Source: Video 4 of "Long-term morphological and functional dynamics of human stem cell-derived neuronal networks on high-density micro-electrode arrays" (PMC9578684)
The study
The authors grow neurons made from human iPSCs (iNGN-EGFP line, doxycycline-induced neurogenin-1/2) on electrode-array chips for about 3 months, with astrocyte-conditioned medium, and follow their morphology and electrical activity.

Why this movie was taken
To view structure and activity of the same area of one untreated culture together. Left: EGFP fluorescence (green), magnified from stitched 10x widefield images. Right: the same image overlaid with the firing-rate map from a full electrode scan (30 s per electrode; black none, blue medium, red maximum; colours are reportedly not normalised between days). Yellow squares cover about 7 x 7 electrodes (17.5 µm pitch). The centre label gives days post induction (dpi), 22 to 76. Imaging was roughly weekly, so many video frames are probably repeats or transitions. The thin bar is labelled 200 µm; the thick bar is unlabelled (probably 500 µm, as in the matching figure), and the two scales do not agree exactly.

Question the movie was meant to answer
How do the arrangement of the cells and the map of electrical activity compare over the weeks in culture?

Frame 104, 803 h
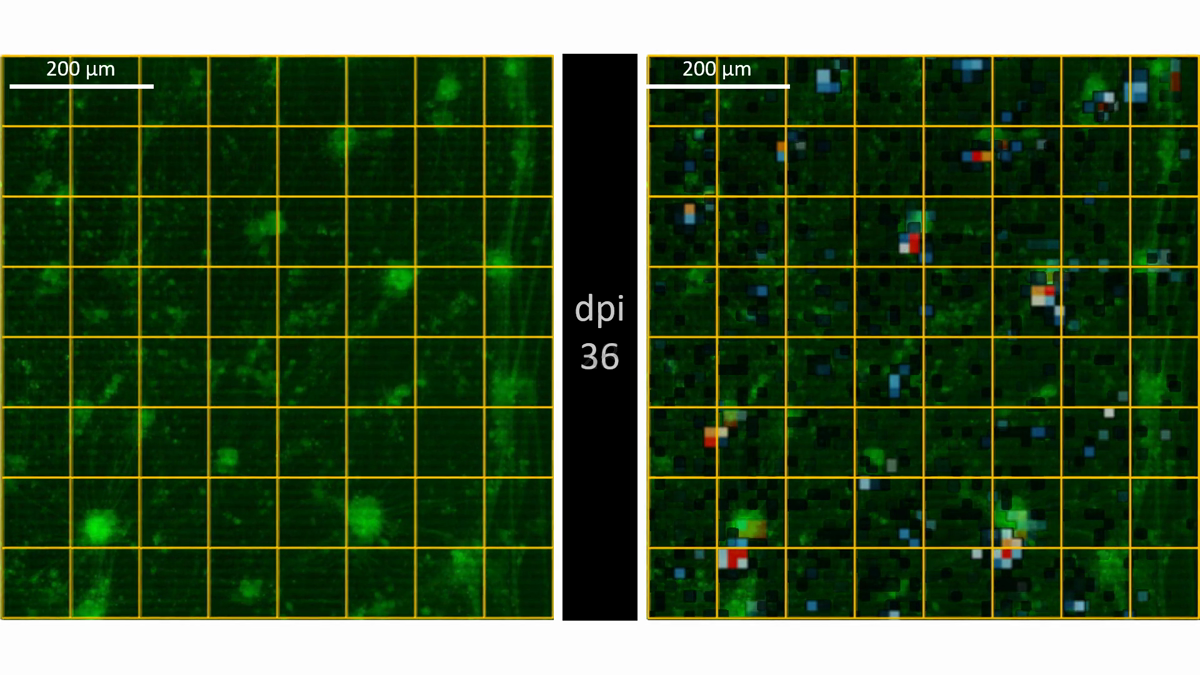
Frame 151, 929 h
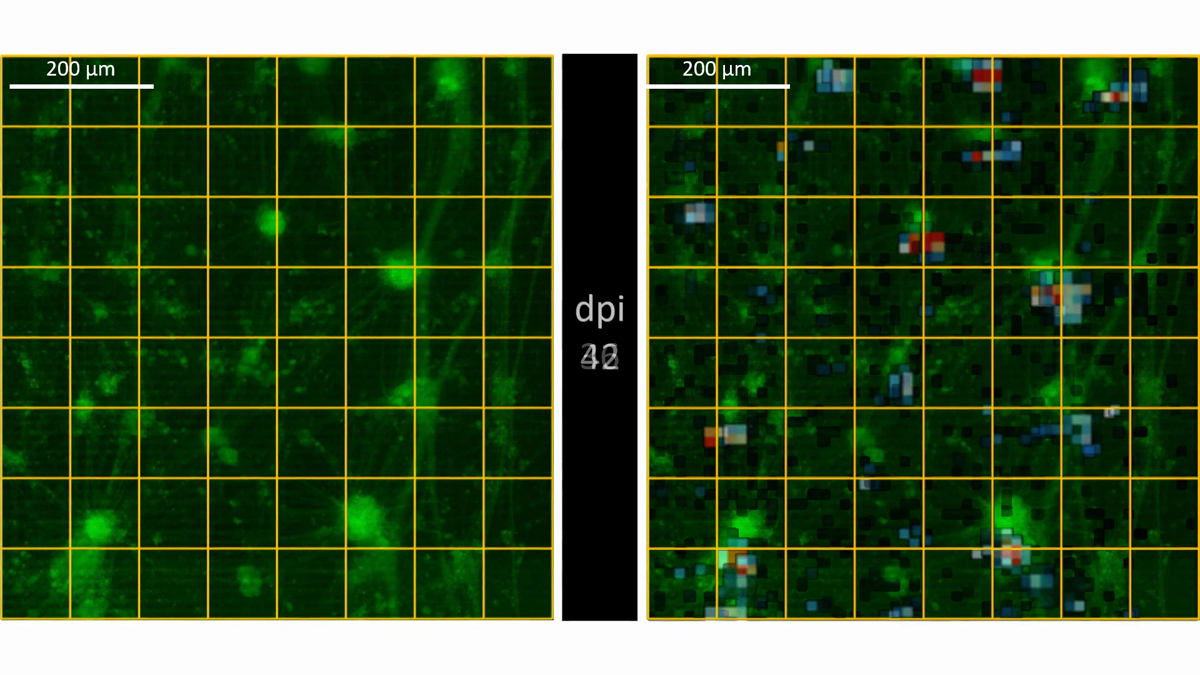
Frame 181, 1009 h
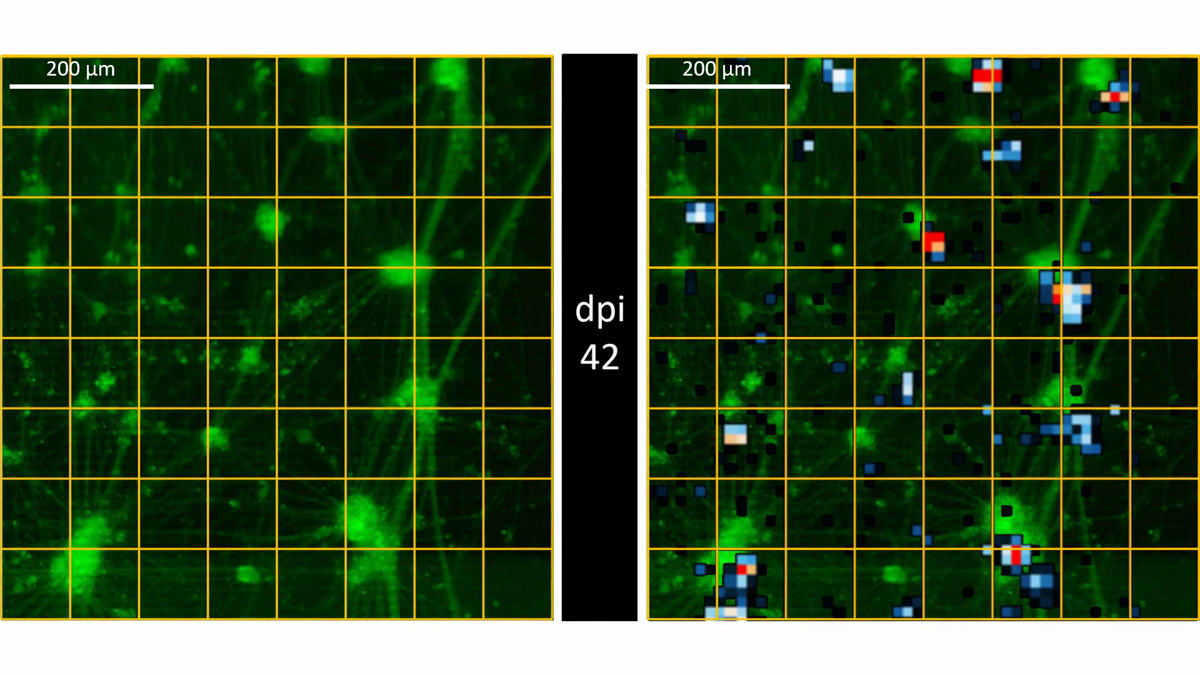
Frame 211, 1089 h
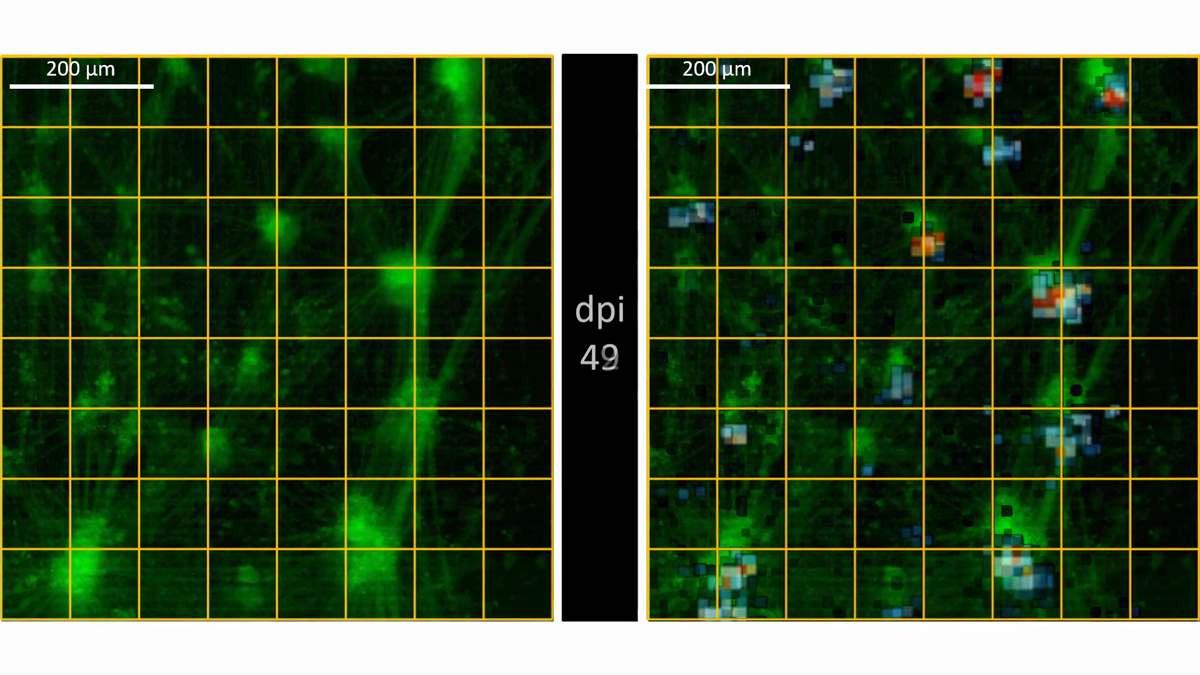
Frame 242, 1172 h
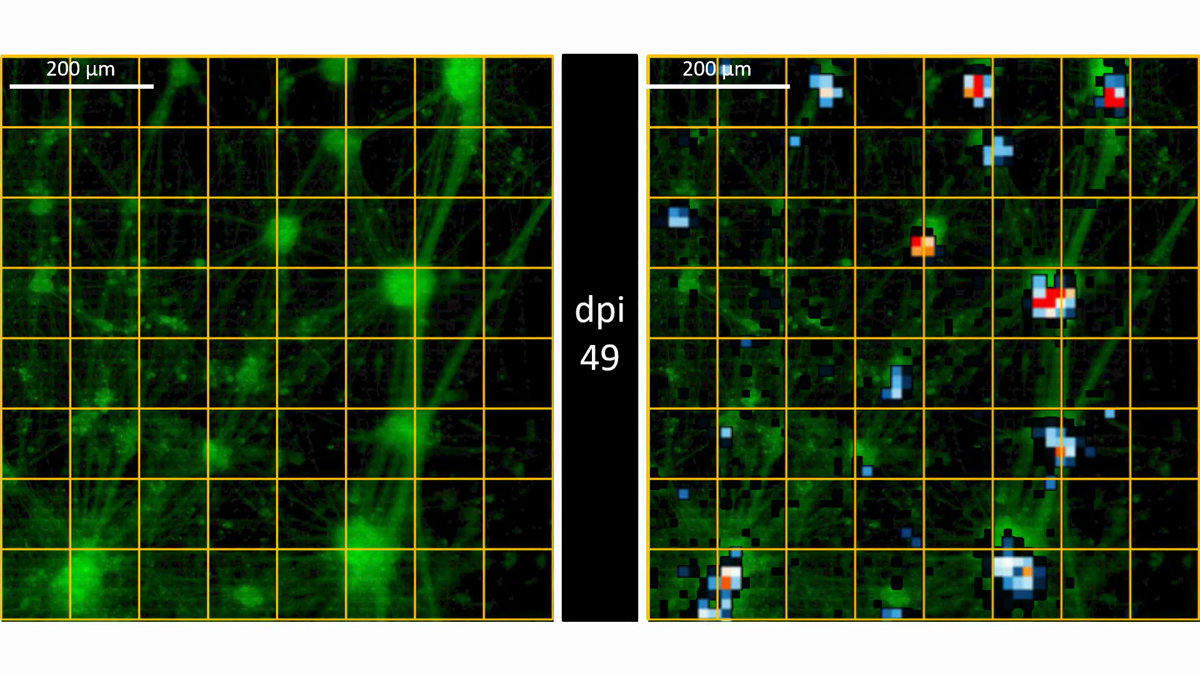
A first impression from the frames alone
A whole tract and its clumps swept sideways together. Seen: the edge clumps and their tract at 36 dpi are replaced at 42 dpi by a tract and clumps about 120 µm nearer the centre, while many clusters elsewhere hold position. The earlier notes say the authors' cell tracks carry edge neurons to these places. Inference: joint sideways movement fits a tensed bundle slipping from its attachments and carrying somata passively, rather than cells migrating one by one. Whether it was a sudden peel or a slow drift is hidden by the gap between recordings.

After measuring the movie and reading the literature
Edge nerve bundles slide inward with neuron clumps
On one chip of human stem-cell-derived neurons, fibre bundles along three of the four rims lay about 50 to 150 micrometres further in from one imaging session to the next at their larger moves, with their pattern of cell clumps often preserved, while clumps in the middle moved little.

What could not be tested comes first. The frames between 36 and 42 dpi are a cross-fade of two stills, so no movement is seen in progress; force and adhesion were not measured; and only one chip shows the event.

The change of position is real. The right tract lies 135-147 µm further in at 42 dpi at 3 of 3 heights, while 28 of 33 matched interior clumps shifted a median of about 25 µm with little sideways trend. The reader's account of the clumps needs correcting: three resident clumps already lay near the later line, and one hardly moved. The rim bead shows as a new lobe next to it. Rim and resident clumps joined.

The whole-chip movie puts this in context. Tracts line the sensor rim at 28 dpi, and 3 of 4 move inward: right by 42 then 118 µm, left by 67 then 150 µm, bottom by 6, 54 and 93 µm over three intervals. The top could not be followed. This is a staged inward retreat, not one peel.

Did bundles and clumps travel together? After removing whatever was already present on the later line, the bead pattern is retained in 4 of 7 side-intervals, including the largest move of each of the three followed rims. It is not retained beyond chance in 3 of 7: left 28-36, bottom 28-36 (hardly moved) and bottom 36-42 dpi. A left match across 28-42 dpi also fails. Part of the upper-left strand seems to stay behind. I put joint displacement at about 75%. Tension with loss of grip is the best cause, at about 60%, helped by the straight fibres to the old rim and by the early detachment of three of six sister chips, but it is inference. One-by-one migration and replacement by a new tract remain open.

The paper holds much of the raw evidence. Supplementary Fig. 1 shows tracts at the rim and later further in; Fig. 2 and Supplementary Figs 2 and 3 plot inward tracks; Supplementary Fig. 4 pools displacement without direction. The text speaks of mechanical interaction and neurons being pulled together. I did not find the joint sideways move of a rim tract described. The nearest opened work, PMC10999686, shows contracting bundles moving whole aggregates in 3D columns. What is left is a flat-chip, sideways example on one human culture, with a practical warning that rim neurons may leave their electrodes as a group.

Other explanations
Neurons migrating inward one by one, with axons following: about 15%. For: no images between sessions; bead pattern not retained beyond chance in 3 of 7 side-intervals. Against: retained in 4 of 7, including the largest move of each followed rim.
A new tract between resident clumps while old rim cells die: about 10%. For: three resident clumps already sat near the later right-hand line. Against: removing resident structure leaves the right 36-42 match at r=0.67; an extra lobe appears beside a resident clump; active electrodes fell from 3 to 0 in the outermost column and rose from 4 to 23 in the next, though display scaling differs by day.
A whole cell or matrix sheet contracting with the tract as its hem: not separable from the favoured view. Blob counts fell in the outer right band (26 to 10) and left 55-80 band (56 to 12), while controls went 21 to 20, 15 to 17, 23 to 19 and 32 to 27; the left 15-35 band did not fall (12 to 15), and the bands contained the tracts. Weak.
Stitching, focus or display artefact: under 2% (opposite directions; interior clumps).

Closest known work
Nearest opened: PMC10999686 (passages). In rat 3D micro-columns, contracting axon bundles move whole neuron aggregates and stretch axons behind them. Same: bundle force moves clumps of somata. Left as new here: sideways inward displacement of rim bundles with their beads on a flat chip of human neurons, on 3 of 4 rims of one chip.
PMC9578684 (opened): source; has the images and tracks and a general mechanical statement, not the coherent sweep.
PMC3904852 (opened, passages): locust cultures; neurite tension against adhesion moves neurons and forms clusters and thick bundles. Same mechanism class; different species, no rim tract.
PMC6783273 (opened, passages): rat cortical networks; clustering by neuronal migration; supports the migration rival.
PMC9008225 (opened, passages): same group's earlier standard-array cultures; no sweep in passages read.
PMC5478281 (abstract only): axon tension and zippering.
PMC2717249 (Anava 2009): not in the open collection, unread; known from its citation in PMC3904852.

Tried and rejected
Debris patch correlation hit its search limits with inconsistent shifts: gives no support for registration, dropped for clump matching. Electrode-pattern phase: weak in columns. Direct 28-to-42 dpi bead match: left r=0.28, fraction 0.124 (not above null); right r=0.35, 0.000. Left 28-36 fails both nulls. Bottom 28-36 and 36-42 do not pass. Earlier image on the later line also resembles the right 36-42 result (r=0.37), which prompted the partial test. Top rim not trackable. Blob bands and active-electrode counts are confounded. First null-line run failed, rerun in a check. A single 36-42 dpi jump is rejected.

